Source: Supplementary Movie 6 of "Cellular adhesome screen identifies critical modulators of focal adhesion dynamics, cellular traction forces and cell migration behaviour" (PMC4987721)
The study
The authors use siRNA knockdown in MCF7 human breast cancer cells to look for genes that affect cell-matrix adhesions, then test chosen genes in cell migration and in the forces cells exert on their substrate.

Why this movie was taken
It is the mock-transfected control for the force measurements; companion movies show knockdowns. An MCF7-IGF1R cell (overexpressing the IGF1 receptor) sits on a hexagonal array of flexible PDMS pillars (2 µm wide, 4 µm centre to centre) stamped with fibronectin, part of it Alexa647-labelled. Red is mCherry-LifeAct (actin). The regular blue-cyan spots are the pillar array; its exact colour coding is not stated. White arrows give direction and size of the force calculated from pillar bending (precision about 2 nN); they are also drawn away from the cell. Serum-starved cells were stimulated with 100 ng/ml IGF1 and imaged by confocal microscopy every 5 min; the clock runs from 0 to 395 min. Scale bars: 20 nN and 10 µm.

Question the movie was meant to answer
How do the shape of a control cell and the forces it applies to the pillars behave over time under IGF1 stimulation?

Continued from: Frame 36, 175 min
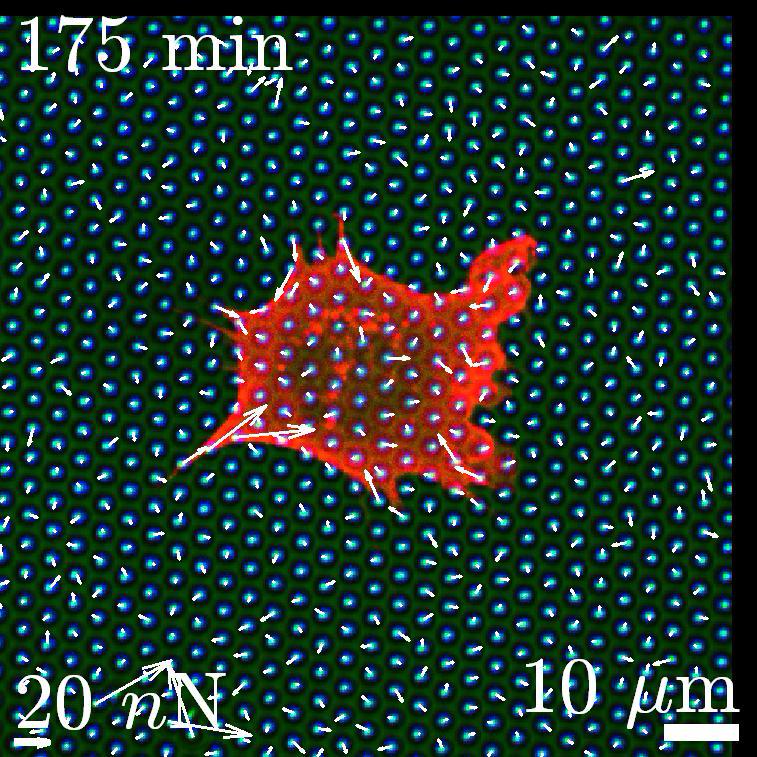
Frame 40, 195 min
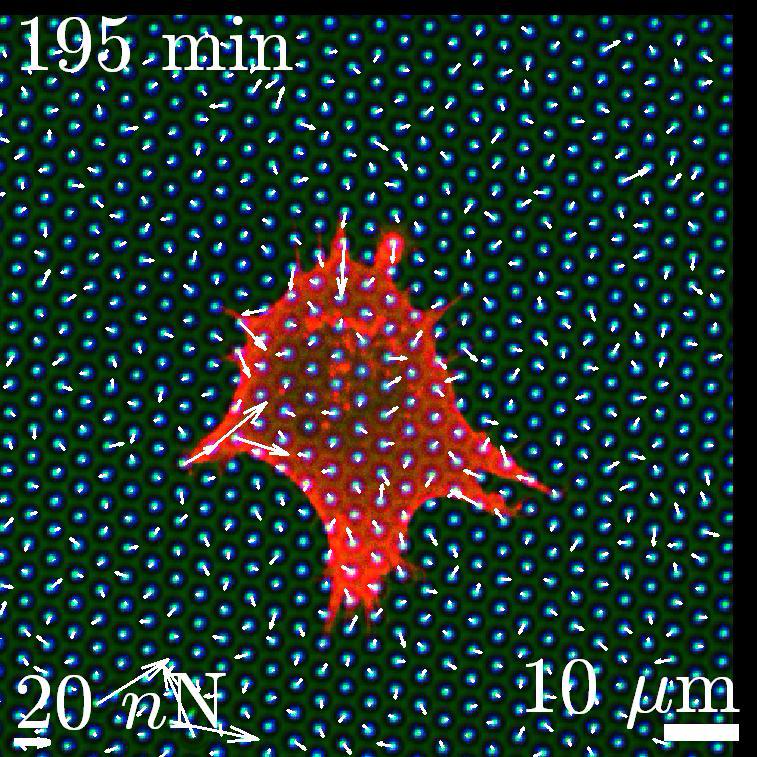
The cell abandons the scalloped front and throws its protrusion out between its loaded corners, so my provisional front-rear arrangement did not hold. By 180 minutes the upper process has shrunk to spikes while the lower one becomes a bulbous arm. By 185 the front has smoothed and pulled back, and that arm is reduced to thin strands, some still bending pillars inward at roughly 15–20 nN.

A new arm grows from the neighbouring fibre-bearing site opposite the top, already pulling about 20 nN, again supporting regrowth at retained adhesions. It reaches about 25 µm by 190 minutes with a necked, forked end and mostly weak traction, then its bulbous end retreats about 8 µm, leaving a broad stub with fibres.

Tension redistributes as it grows: the top corner rises from about 28 to 40 nN, then eases to about 33. One tapered-corner pillar drops from about 45 to 30 nN and turns its pull toward the new arm, probably because contractile edge bundles realigned. The body stays put.

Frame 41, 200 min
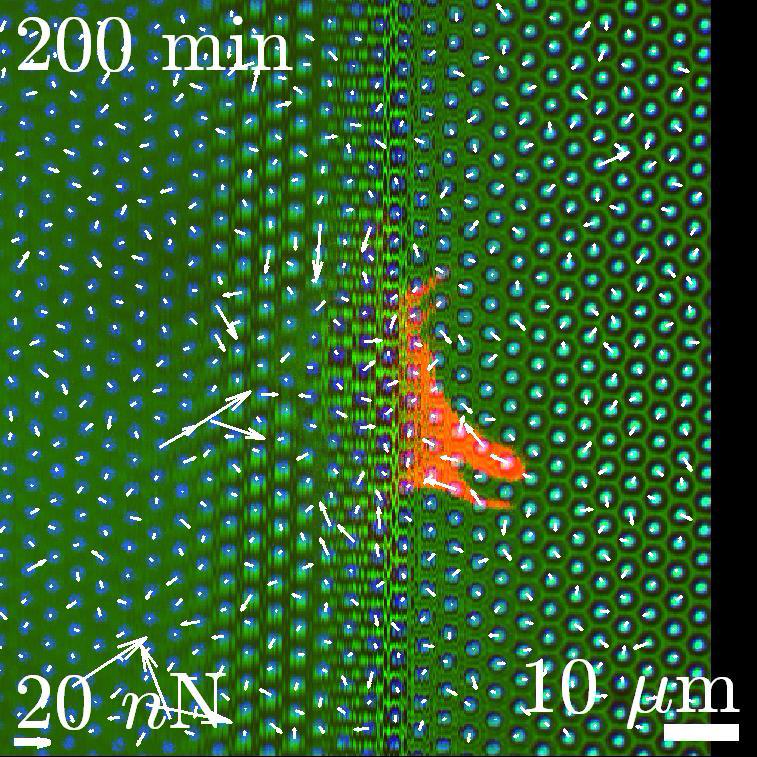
The cell probably stays spread and under tension; the disappearance of most of its LifeAct signal here cannot be read as detachment or actin loss. Acquisition is disrupted across much of the field, blurring the pillars on cell-free ground too, and the whole array has shifted a few micrometres. The calculated forces, though less reliable in that region, match the previous pattern: the tapered corner still pulls at roughly 30–40 nN and the top at just over 30 nN, which would require a cell still attached there.

On the flank that remains readable, the fibre-bearing site rebuilds. Its thin upper strand thickens into a blunt, LifeAct-rich process without advancing much relative to the pillars, while the lower strand persists. Pillars nearby bend inward at about 15–20 nN. This supports retained strands being refilled by new actin assembly while their adhesions bear load. The fate of the lower stub and the opposite margin can't be judged.

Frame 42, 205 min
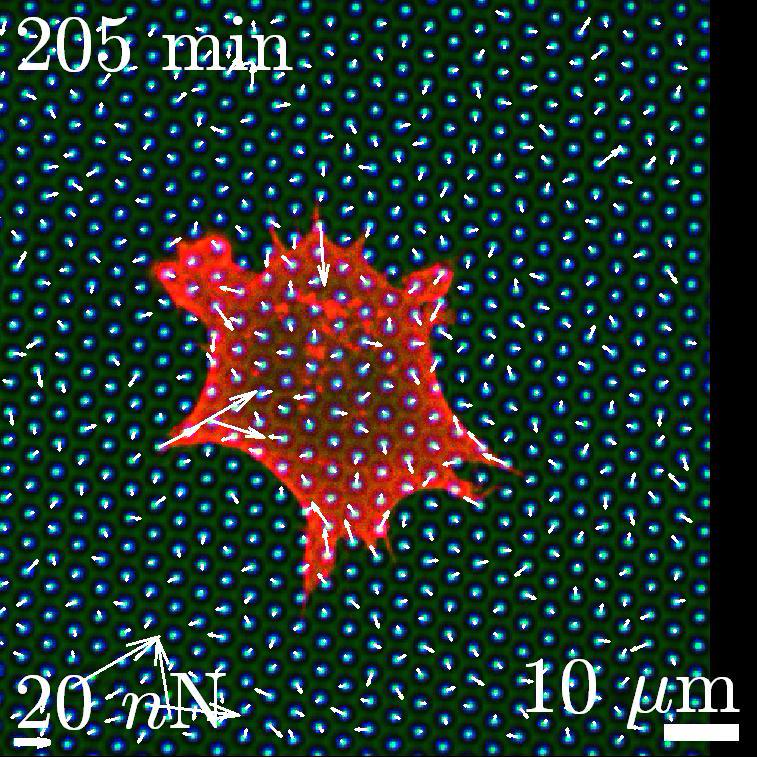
The cell is intact, spread and still anchored, confirming that the LifeAct loss at 200 minutes was an acquisition failure. The tapered corner pulls at just over 40 nN on one pillar and about 30 nN on its neighbour, and the top at about 34 nN, so tension was sustained across the gap, with LifeAct-rich concave margins between anchors.

At the fibre-bearing corner, the blunt upper process is now a thin pointed strand and the lower one has shortened to a stub with a curled fibre, probably slackened after losing its attachment. My evidence for refilling by actin assembly is therefore weaker: the process was short-lived at best, and the disrupted frame may have exaggerated its thickness. Nearby pillars still bend inward, at about 15 nN.

Elsewhere, the shoulder carries a knobbly LifeAct-rich lobe about 10 µm across with near-background traction, while a pillar at its base pulls about 17 nN. A smaller lobe has appeared at the upper corner across from it. The lower side has a tapering arm and a smaller projection, pulling about 15–17 nN; the gap hides when these arose.

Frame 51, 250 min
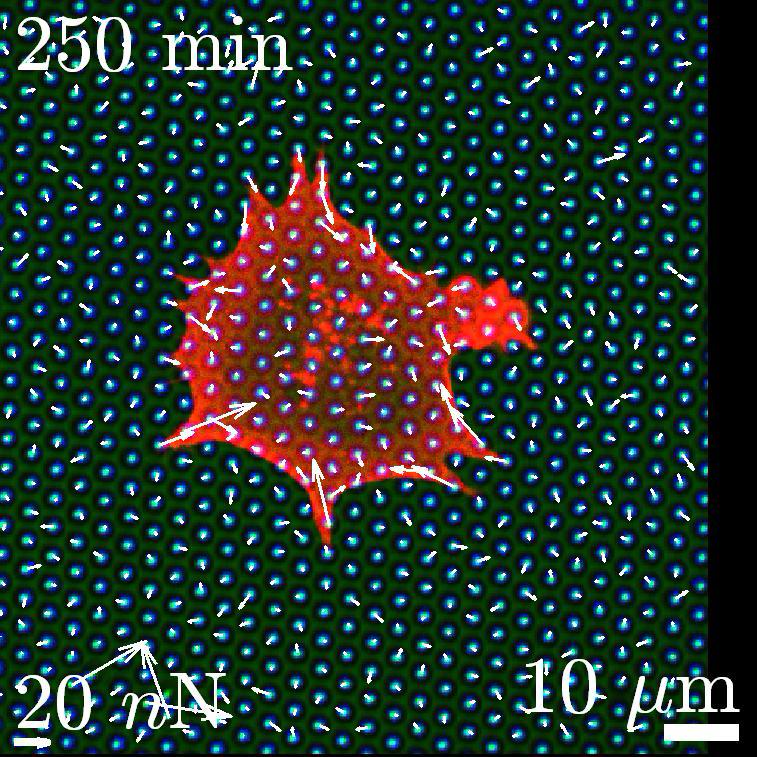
The cell converts part of a protrusion into lasting spread area while tension shifts to its lower anchors. By 220 minutes, a LifeAct-rich lobe grows between shoulder and top, and by 230 it reaches about 19 µm beyond the old edge on a narrow neck, with weak pull at its bulbous end. By 240 it has retreated to spikes, but the edge stays roughly 8 µm ahead of its 205-minute position, held by several pillars pulling inward at about 15–18 nN. Spread area rises from about 1,230 to 1,315 µm². The old top pull (about 34 nN) fades as the lobe passes, probably because load is shared among new adhesions.

Meanwhile the lower arm shortens to a tapered strand whose pillar rises to about 37 nN, suggesting adhesion reinforcement. The fibre-bearing corner reaches about 25 nN; the tapered corner still holds about 40 nN on one pillar, but another falls from about 30 to 17 nN.

A flank arm at 240 minutes is gone by 250, when a weakly pulling lobe extends opposite. The outline has shifted toward the top, but the central LifeAct puncta stay within about 2 µm, so the cell still isn't clearly migrating.

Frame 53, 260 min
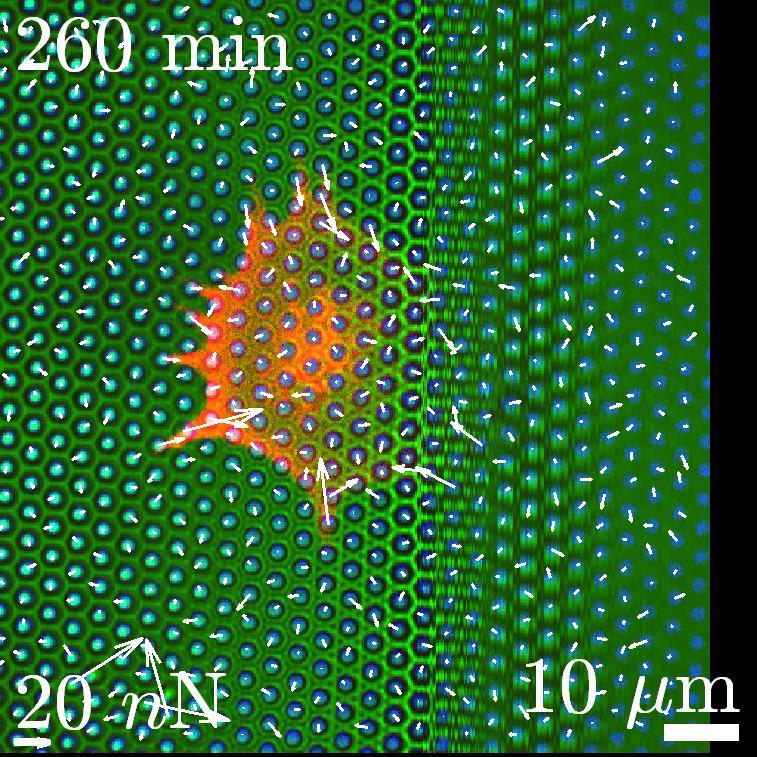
The cell puts its new growth into the weakly pulling flank lobe while its older corners stay loaded. By 255 minutes the lobe has become a broader, forked arm: its root has filled in, and a second LifeAct-rich lobe has turned about 10 µm down beside the concave margin. Pillars beneath it bend little above background, again suggesting actin assembly ahead of strong adhesion coupling. The opposite flank pulls back slightly between its spikes, probably because those tips stay attached as the edge contracts.

At 260 minutes the arm's fate cannot be judged: another acquisition failure or focus loss hides LifeAct there and disturbs cell-free pillars too. The diffuse LifeAct signal replacing the central puncta may have the same cause. The tapered corner still reads about 40 nN and the lower strand about 37 nN, while the fibre-bearing corner reads about 20–25 nN. This persistent, opposed traction argues that the cell remains anchored and contractile, though values in the disturbed region are less reliable.

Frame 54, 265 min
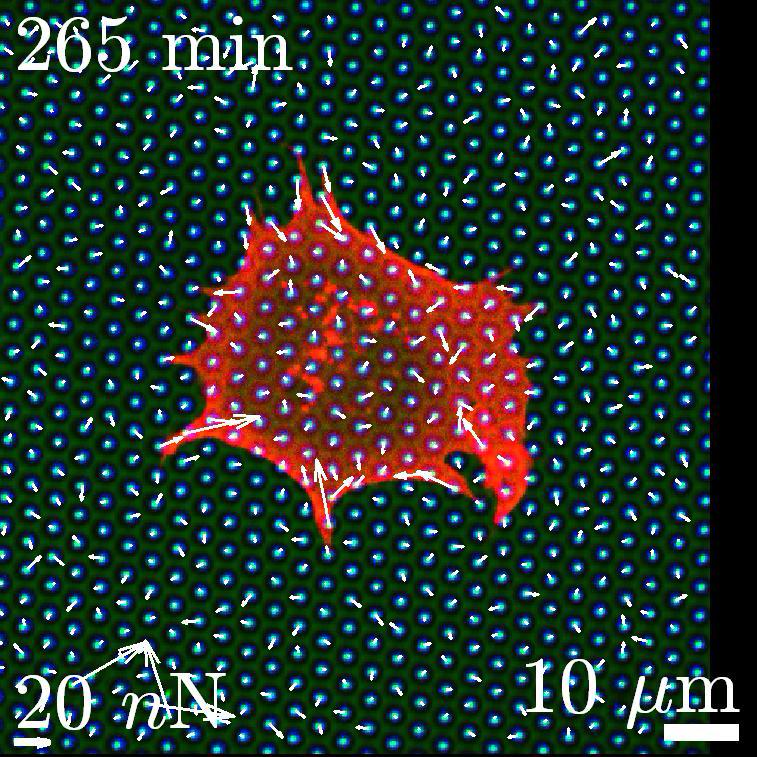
The cell is intact and now broadly spread, about 50 µm across both ways. The forked flank arm has become a wide lobe continuous with the body, with short spikes along its LifeAct-rich edge. This looks like a second case of protrusion being converted into spread area, probably by branched actin filling the space between arms, though the disrupted frame hides when it happened. The second lobe survives as a tapering hook, separated from the fibre-bearing corner by a narrow cell-free notch.

Traction at the hook's tip and the new outer edge is near background, but a pillar at its base bends inward at about 19 nN, again placing firm coupling behind the edge. The older anchors hold: about 40 nN at the tapered corner, 36 nN at the lower strand and 24 nN at the fibre-bearing corner. A smooth LifeAct-rich margin spans top to flank, probably under tension.

The central puncta are back, so their loss at 260 minutes was an imaging effect.

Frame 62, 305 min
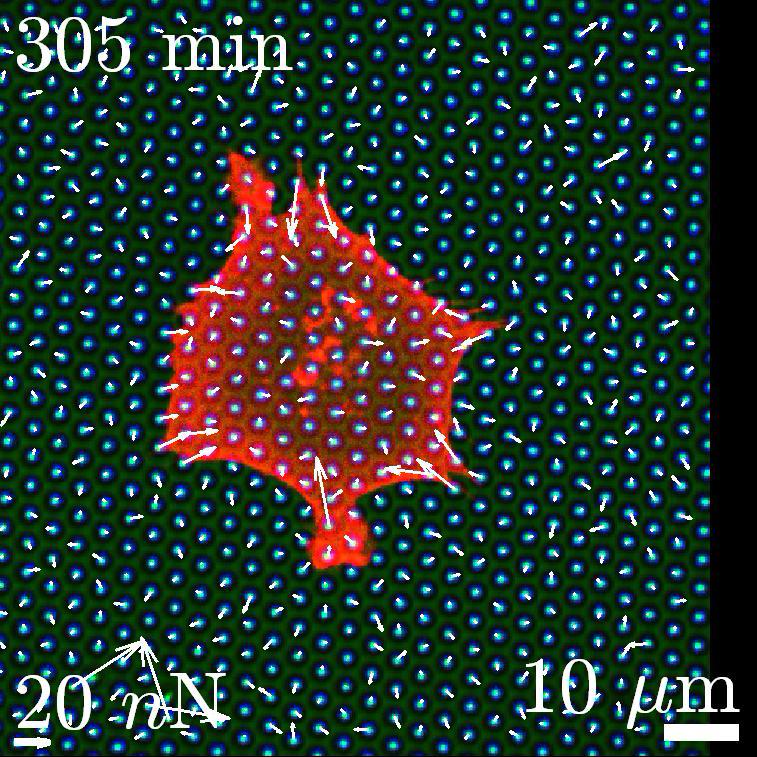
The cell undoes most of its spread on the flank-lobe side and rebuilds it on the opposite, spiky flank. The hook collapses to a strand by 270 minutes, and the wide lobe retreats about 10 µm to a concave margin, so my "conversion to spread area" there was only temporary. A round-tipped arm shoots about 15 µm from the upper corner by 280, then has largely withdrawn five minutes later.

On the spiky flank, lobes fill the gaps between attached spikes from 275 minutes, and a foot beyond the tapered corner comes and goes between 290 and 300, leaving a nearly straight, LifeAct-rich edge. The tapered corner's peak pull falls from about 40 to 20 nN by 305, when three pillars there each carry just under 20 nN, probably because more adhesions share the load.

The lower strand, still pulling about 38 nN, sprouts a broad foot by 305, and the top, now near 30 nN, grows a new arm beside it. Strong load therefore doesn't prevent local protrusion. The central puncta barely move, so this is redistribution rather than clear migration.

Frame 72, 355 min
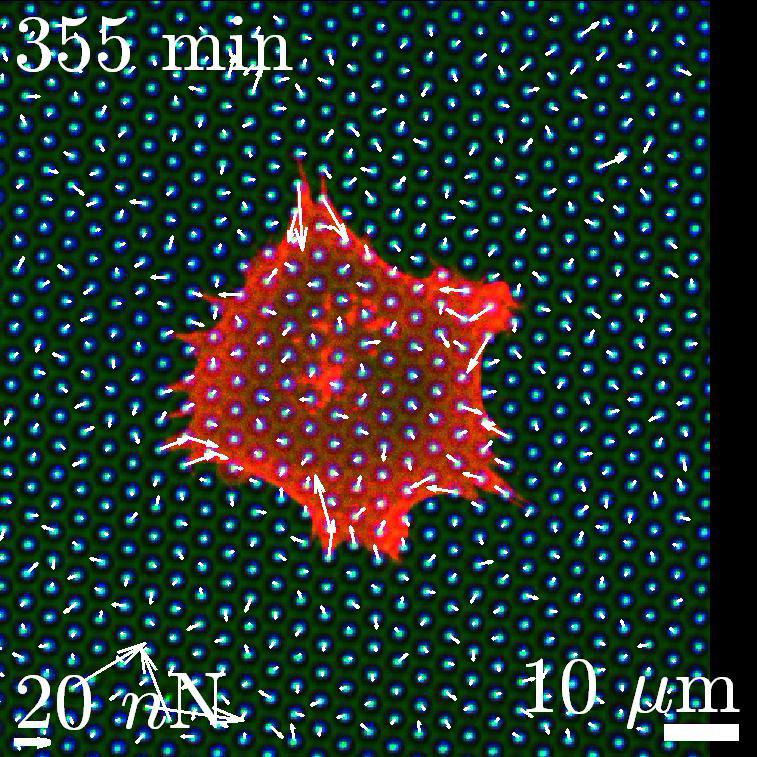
The cell keeps sending out short lobes from loaded corners but now holds a broad, many-cornered shape. By 315 minutes the new arm beside the top and the broad foot are gone, and lobes on both upper corners vanish by 330. A LifeAct-rich, two-pronged process then reaches about 10 µm from the fibre-bearing corner and withdraws to spikes by 345. A regrown foot on the lower strand mostly retracts by 355, but leaves a wider, pointed base.

The flank beside the fibre-bearing corner has advanced about 4–5 µm, perhaps because short protrusions formed adhesions before withdrawing. The spiky flank recedes about 3 µm between attached tips, so its straight edge was partly temporary. The top now pulls at about 37 nN and the lower strand has eased to about 30, while the tapered corner stays near 20. A new lobe on the upper corner has pillars at its base pulling at about 15–20 nN. The central puncta stay put, so opposed anchors probably still prevent migration.

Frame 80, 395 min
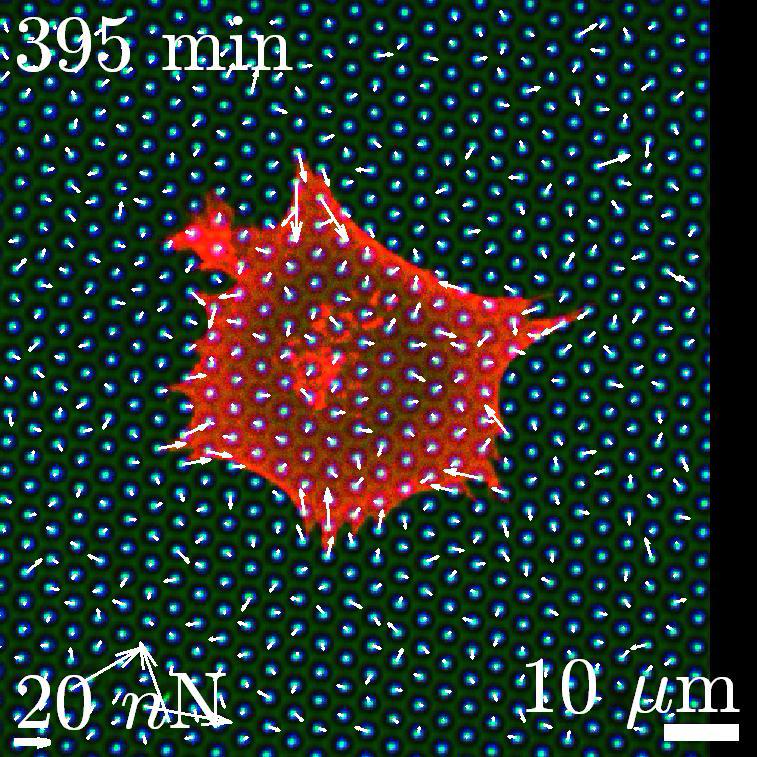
The cell ends as it has behaved throughout, testing new ground from held corners without travelling. The upper-corner lobe shoots out about 10 µm by 360 minutes, then thins by 375 to two pointed strands whose pillars bend inward at about 15 nN. Its root stays spread and the flank below it has advanced about 2–4 µm, so collapse again leaves a small gain, probably secured by adhesions formed near the base.

The lower foot is gone by 360, leaving a comb of attached spikes. The strongest pull there falls from about 30 to 21 nN while neighbouring pillars carry about 10–13 nN, consistent with load sharing. At the top, a brief lobe appears, and the gap between spikes fills; its peak eases to about 32 nN, with about 16 nN at a pillar nearer the tip. A LifeAct-rich shoulder lobe, growing by 390 and spiky by 395, pulls near background.

Spread area ends near 1,510 µm², about twice its starting value, yet the central puncta hardly move. This control cell couples rapid protrusion turnover to longer-lasting, balanced traction, without clear net migration.

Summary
This cell pushes its edge out with polymerising actin, grips fibronectin-coated pillars through integrin adhesions and pulls them inward, presumably with myosin II. IGF1 might drive protrusion through PI3K and Rac1, as in MDA-MB-231 cells, but parental MCF7 cells did not activate Rac1 (PMC3180068) and no signalling was imaged here.

Until about 65 minutes, the initially elongated cell repeatedly extended, loaded and lost long arms, some retracting over 20 µm in five minutes, while its spread area stayed near 750 µm². It broadened briefly at 85 minutes on more durable corners and lengthened again at 95. From about 100 minutes it spread progressively, from about 770 to 1,030 µm² at 175, 1,315 at 250 and 1,460 at 275, then dipped and ended near 1,510, twice its starting area. LifeAct-rich concave margins probably carried tension between corners, and lobes kept coming and going. Peak pull reached about 40–45 nN at the tapered corner at 175 and 205 minutes and stayed near 40 until about 280, when load began to spread among neighbouring pillars. It never clearly migrated: the body centre ended about 9 µm from its start on the pillar array. LifeAct losses at 200 and 260 minutes were imaging failures.

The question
The movie answers the question clearly for this cell, but only partly for control behaviour. The cell changed from an elongated, multi-armed form (0–65 minutes) to a broad, cornered one (160, 250 and 395 minutes), while short protrusions turned over. Forces were local and mainly inward, strongest at corners: about 25 nN at the start, up to 40–45 nN at 175–205 minutes and about 32 nN at the end. The summed arrows above background roughly doubled, broadly in step with area, so overall pull grew with spreading; this is a drawn-arrow estimate, not a total force. Protruding tips usually pulled near background, as in the flank lobes at 160 and 250 minutes. In the control migration movie, many cells also change from flat to thin-armed within the first hour or so, so long arms are not peculiar to this cell. The movie cannot show that IGF1 caused the changes, because it has no unstimulated or before-stimulation comparison, and one cell cannot represent the controls.

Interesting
First, relative to the array, the same two pillars carry the tapered corner's main load at 65, 120 and 205 minutes; by 305 it is shared with pillars one spacing away, while arms come and go. Long-lived or continually rebuilt adhesions could store a site for regrowth. In fibroblasts, filopodial adhesions mature where the lamellipodium repeatedly advances and retracts around them (PMC4167701). I am confident of the position, not the mechanism. Imaging paxillin or vinculin with photobleaching would separate stable from replaced adhesions.

Second, new lobes pull weakly, and a LifeAct line sometimes marks the former edge behind them (140 and 160 minutes). Contractile bundles may stay at the old edge while branched actin advances. I am moderately confident; imaging myosin light chain and Arp2/3, with inhibitors of each, would test it.

Third, central LifeAct puncta stay within about 5 µm of one place from 175 minutes and are more tightly clustered by 395. They could be actin-coated vesicles or mCherry accumulated in lysosomes. My confidence in either is low. LysoTracker, fluorescent dextran and phalloidin staining would distinguish them.

